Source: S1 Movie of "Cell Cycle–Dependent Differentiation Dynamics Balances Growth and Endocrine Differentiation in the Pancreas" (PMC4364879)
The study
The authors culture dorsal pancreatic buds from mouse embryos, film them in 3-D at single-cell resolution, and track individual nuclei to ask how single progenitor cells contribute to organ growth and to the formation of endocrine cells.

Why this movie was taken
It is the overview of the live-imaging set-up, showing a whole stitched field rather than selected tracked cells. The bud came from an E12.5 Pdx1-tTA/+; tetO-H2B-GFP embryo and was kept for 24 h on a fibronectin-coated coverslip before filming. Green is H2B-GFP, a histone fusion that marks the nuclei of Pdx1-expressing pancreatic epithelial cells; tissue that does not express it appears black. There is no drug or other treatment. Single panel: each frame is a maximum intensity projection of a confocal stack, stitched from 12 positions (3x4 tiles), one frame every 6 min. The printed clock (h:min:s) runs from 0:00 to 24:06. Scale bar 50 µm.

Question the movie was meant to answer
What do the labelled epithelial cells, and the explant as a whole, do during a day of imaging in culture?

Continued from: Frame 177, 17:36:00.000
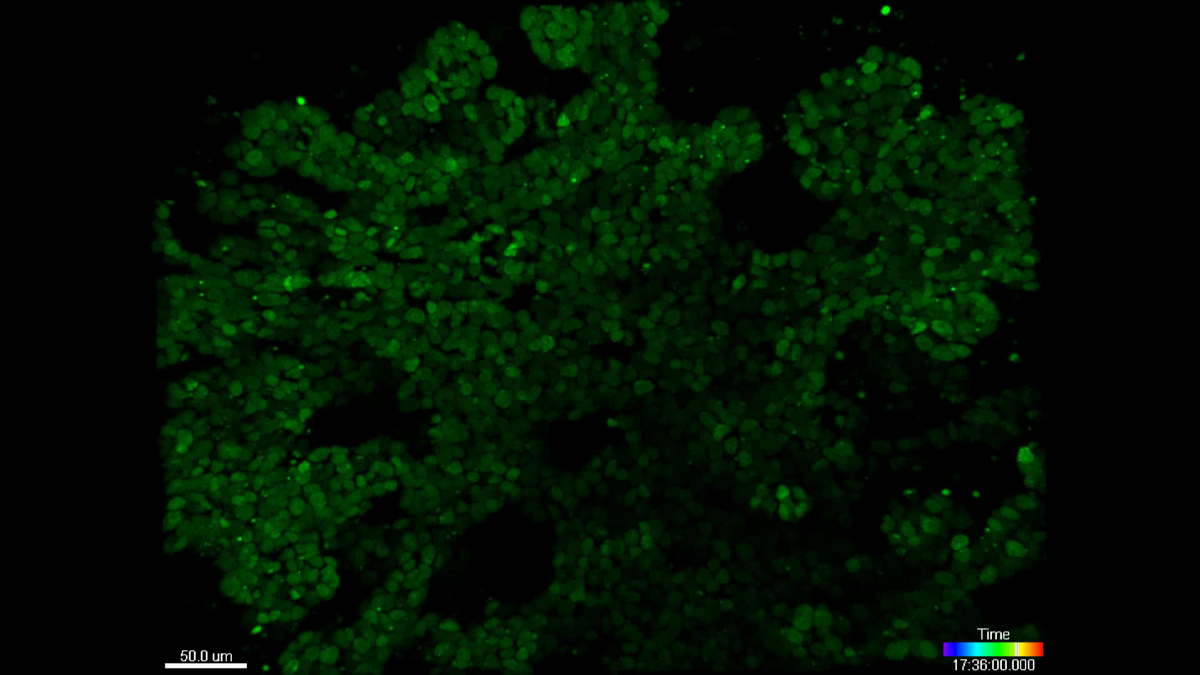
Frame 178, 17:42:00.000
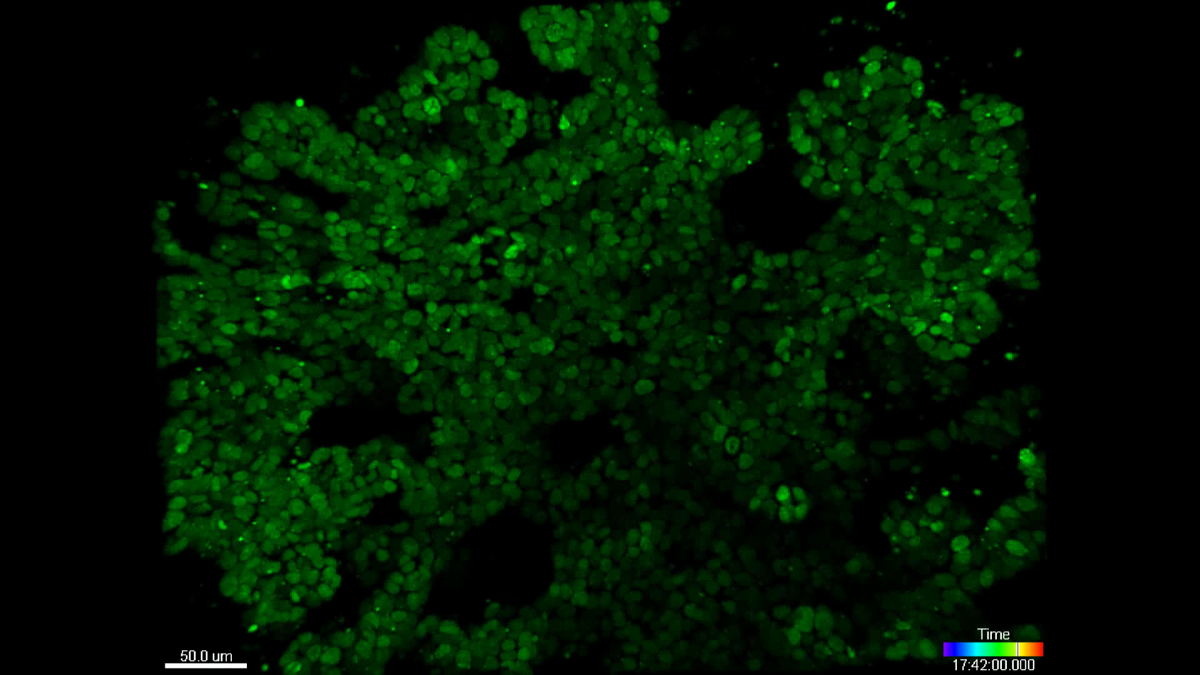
Six minutes is too short for the epithelium to remodel visibly: the branches, core openings and enclosed gap keep their shapes, and most nuclei stay beside the same neighbours. The earlier creep is therefore slow, adding up over hours rather than coming in sudden contractions. Nuclei become about a quarter brighter at once, and equally so in every part of the explant, which points to a change in image acquisition rather than new H2B-GFP, since the stable histone fusion could not accumulate everywhere so quickly.

At the base of an upper finger, one large nucleus becomes coarsely mottled while staying round, beyond what the general brightening would give, so its chromatin is probably condensing for mitosis. In the core, another rounded nucleus shows a bright rim and clumps inside a dark halo, which also looks more like the start of mitosis than apoptosis, though one frame cannot settle either. The compact body outside the long finger stays against the margin, still consistent with an extruded dying cell that has not been cleared.

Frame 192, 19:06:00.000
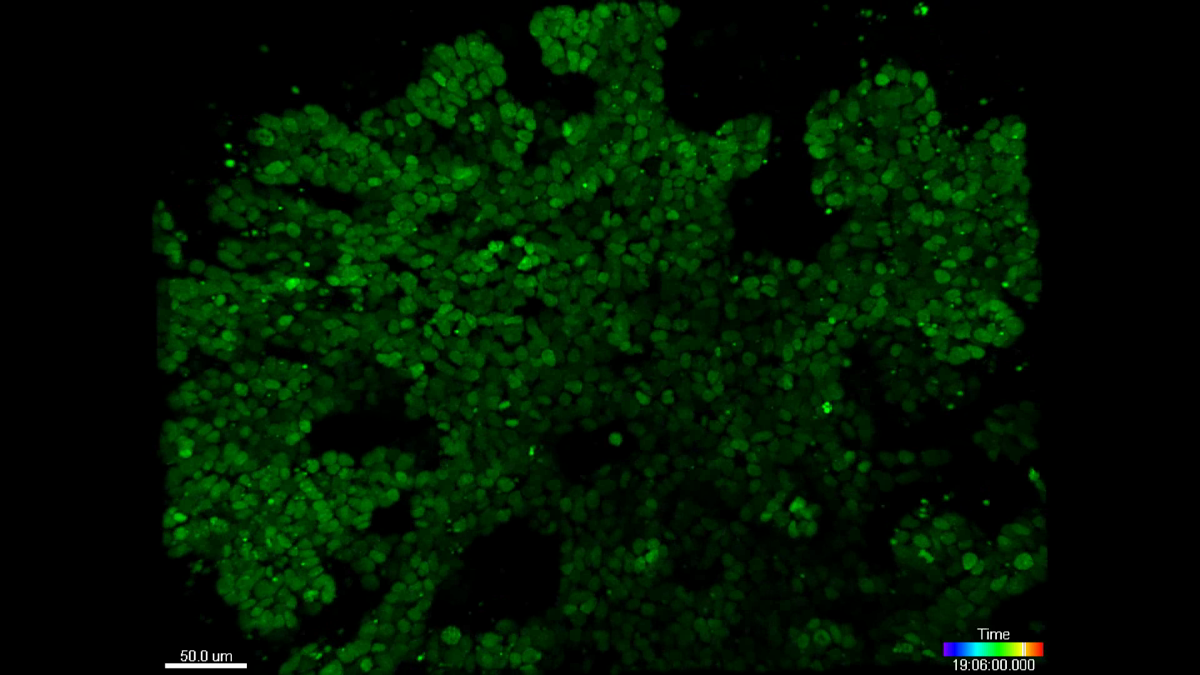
The upper epithelium keeps creeping as a unit, and the difference in speed between neighbours is reshaping it. The upper lobe facing the cleft moves about 10 µm, gradually, the upper fingers and the knob across the cleft somewhat less, and the lowest far-flank lobe almost nothing. The open cleft therefore widens slightly as that lobe pulls away from the knob, whose rounded end becomes angular. The bud below reaches about 15 µm farther out, more than the tissue carrying it, so local rearrangement or traction probably adds to the shared drift.

Division is now conspicuous, with at least nine nuclei separating into two chromatin sets in lobes, fingers and core. The rimmed core nucleus is one of them: it divides at 18:00 into two parallel plates that decondense into neighbouring daughters. The mottled nucleus at the upper finger compacts into a dense plate within 12 minutes, fitting mitosis, although its daughters overlap. Elsewhere, a fragmented body appears at the core's edge and persists about 40 minutes, and fragments collect outside the long finger's tip, consistent with continuing apoptosis. A single round nucleus now sits isolated within a core opening: perhaps a shed cell, or one at another depth.

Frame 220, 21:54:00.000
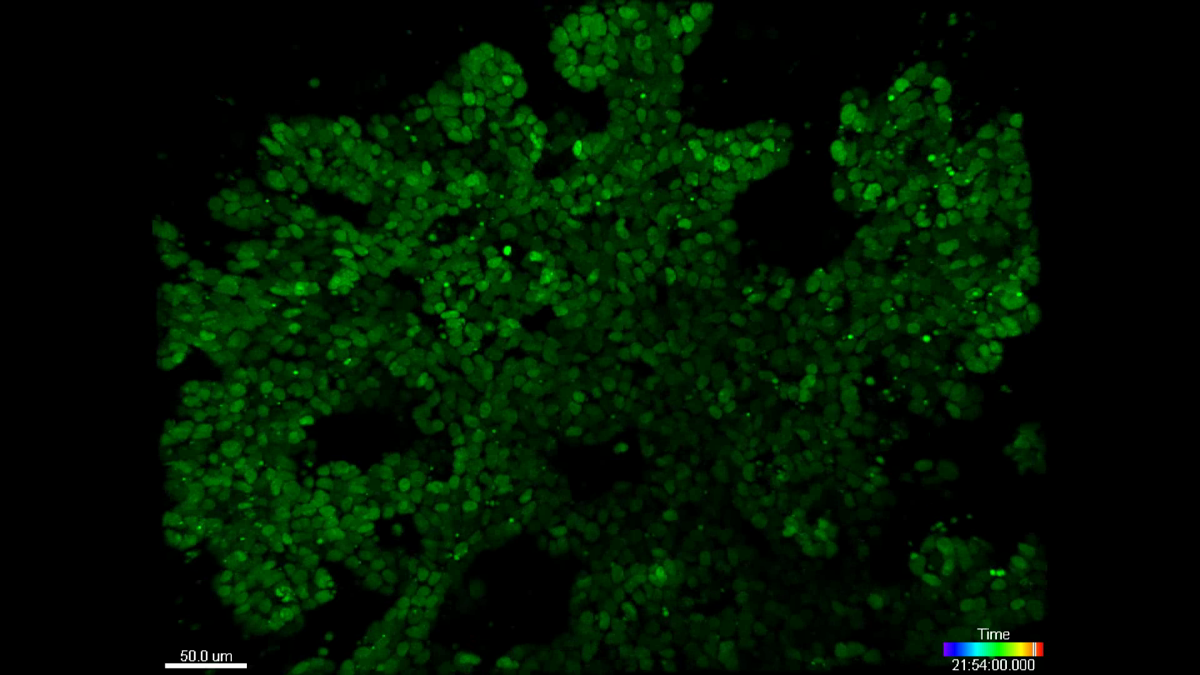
The upper epithelium continues its slow slide: the long finger's tip, upper fingers, knob and the edge of the lobe facing the cleft all shift about 10-15 µm the same way, while the far-flank lobe stays put. That lobe beside the cleft gains a notch at its free end between two blunt points, one with nuclei lined around a dim middle. In other E12.5 explants duct cells pull clefts into the epithelium (PMC11805742), but nuclei alone cannot show that, and earlier shapes were temporary. The pocket beneath the bud fills with dim, probably deeper nuclei; the bud forms a knob again, close to the field's border.

The bright nuclei around the core opening form a clear arch, flatten, then lose their outline by the end as a compact body and fragments appear there. This opening was therefore unstable, which favours a transient gap over a lasting lumen.

At least seven nuclei divide. One pair, between the two upper lobes, separates at 21:36, rounds into dense balls and is replaced by fragments by 21:54, so daughters can probably die. On the lower flank, a bright nucleus stays compact for over an hour before forming two dense balls, far slower than the clear divisions, so apoptosis or failed mitosis is likelier.

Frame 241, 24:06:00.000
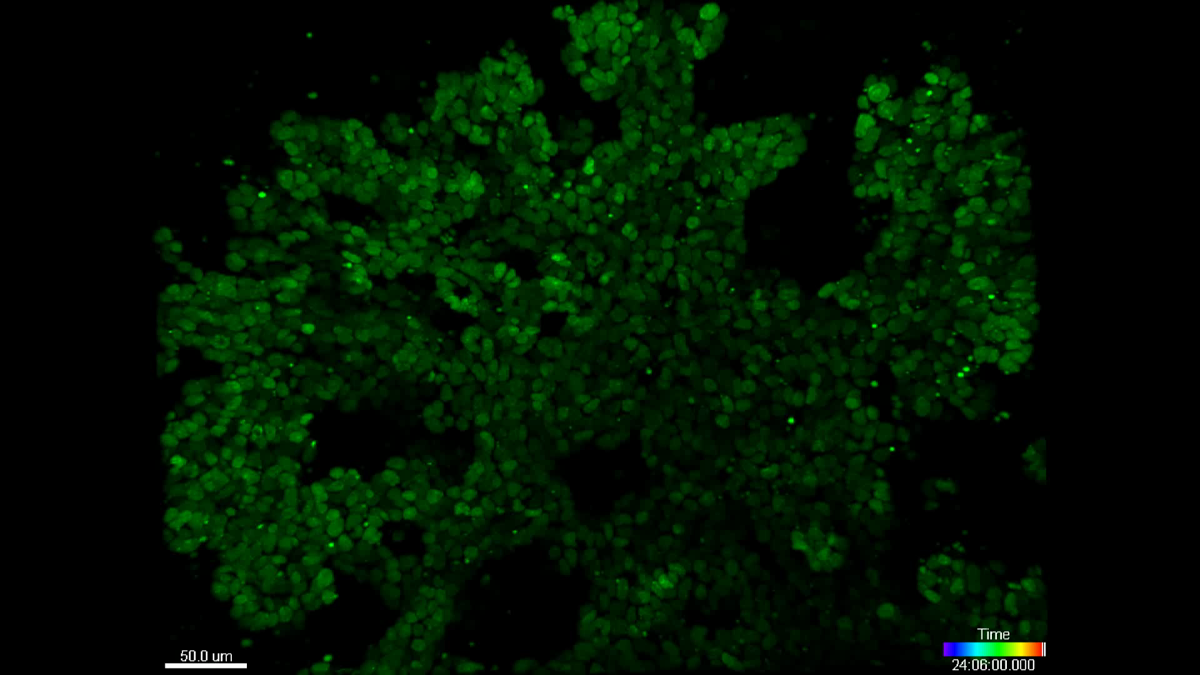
The upper epithelium is still creeping as filming ends: the upper fingers, knob and the edge of the lobe facing the cleft advance gradually by about 10 µm, while the far-flank lobe barely moves. The enclosed gap widens because its outer wall travels farther than its inner wall, so cells are being pulled apart or rearranging locally. In the core, nuclei separate around a growing opening and form a new arch within about two hours, again consistent with stretching, although a lumen cannot be excluded.

The notch in the lobe beside the cleft becomes shallower, so it was not a lasting branch. The rounded knob below flattens into its lobe, now against the field's border, as bright, probably apoptotic fragments appear nearby. The isolated nucleus disappears from its opening, through clearance or movement out of depth. At least six nuclei divide in two hours, in the upper lobes, the knob and the lower tissue.

Over the day, the bud stays connected while tips and openings repeatedly remodel, cells divide throughout and scattered cells die. Tissue also spreads away from the anchored far-flank lobe: the enclosed gap and the large lower gap end about 280 µm apart, from about 220 µm. Whether cell number grows, and what the daughters become, needs three-dimensional tracking and fate markers.

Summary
Pancreatic progenitors form a cohesive epithelium that grows and branches through division, rearrangement and tissue movement. H2B-GFP marks the nuclei of Pdx1-expressing epithelium but not their fate. At 0:00 the bud has already spread into packed lobes around a dim core. Over the day a far-flank lobe stays nearly anchored, its tip extending about 40 µm, while displacement rises steadily with distance from it, to 100-130 µm in the upper lobes. The tissue therefore spreads, mostly by about 13:00, as well as slides: the enclosed gap and the large lower gap move from about 220 to 280 µm apart. Large-scale shear is slight.

Cells divide throughout. At least 40 nuclei can be seen to form a plate and part into two chromatin sets within one 6-minute frame, in lobes, fingers, bud and core, among them the rimmed core nucleus at 18:00. Other cells condense and fragment, probably by apoptosis, and one pair of new daughters appears to die by 21:54.

Branch shapes are unstable. The stalked bud by the outer lobe stands clear at 3:00, merges by 7:00, then swells and flattens repeatedly. The enclosed gap is nearly open outward at 9:48 and clearly open by 14:30. The pocket beside the bud, round at 7:00, is largely filled with nuclei by 21:54. The epithelium nevertheless remains connected.

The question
Largely for behaviour, not for fate. The explant survives as a connected epithelium, spreads from an anchored flank, remodels its lobes and gaps, and contains many dividing cells alongside scattered death. More divisions are recognised after 17:42 (22 in 6.4 h, against 20 in the 17.6 h before). An abrupt brightening by about a quarter at 17:42 does not by itself create these, but other changes in imaging or tissue depth could make divisions easier to see, so a faster rate is not established. Nor is net growth in cell number: tissue leaves through the field's borders, notably most of the outer lobe, and the projection superimposes depths. Endocrine formation cannot be judged, because H2B-GFP carries no fate information. Single divisions and their daughters can be followed, which shows that the tracking the question needs is feasible in the original stacks.

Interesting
1. A compact cluster of brighter nuclei persists as the tissue carries it about 130 µm: two or three nuclei at 0:00, a rosette around a small dark centre at 17:42, looser by 24:06. It could be a clone, a microlumen or an endocrine cluster. In other work with this reporter, non-dividing endocrine clusters kept their label after the transgene was shut off (PMC5605525), but nothing shuts it off here. I am fairly confident it is the same cluster, unsure of its identity. Backtrack it in 3-D, then stain for Neurog3, insulin/glucagon, and Muc1 or aPKC.

2. Core nuclei become more distinct: tracked core tissue rises from about a third to half of the whole explant's mean brightness, mainly between 7:00 and 13:00, before the imaging step. The bud may be flattening as it spreads, or cells may be dividing or moving inward. I am confident of the change, not its cause. Measure thickness and nuclear counts in the stacks, with EdU labelling.

3. On the flank opposite the bud, elongated nuclei line up in rows at 14:30 and 17:42, between the moving tissue and the anchored flank. Stretch may align these cells. I am moderately sure of the alignment, less of the cause. Map nuclear orientation against local strain, then use laser cuts or mild myosin inhibition.

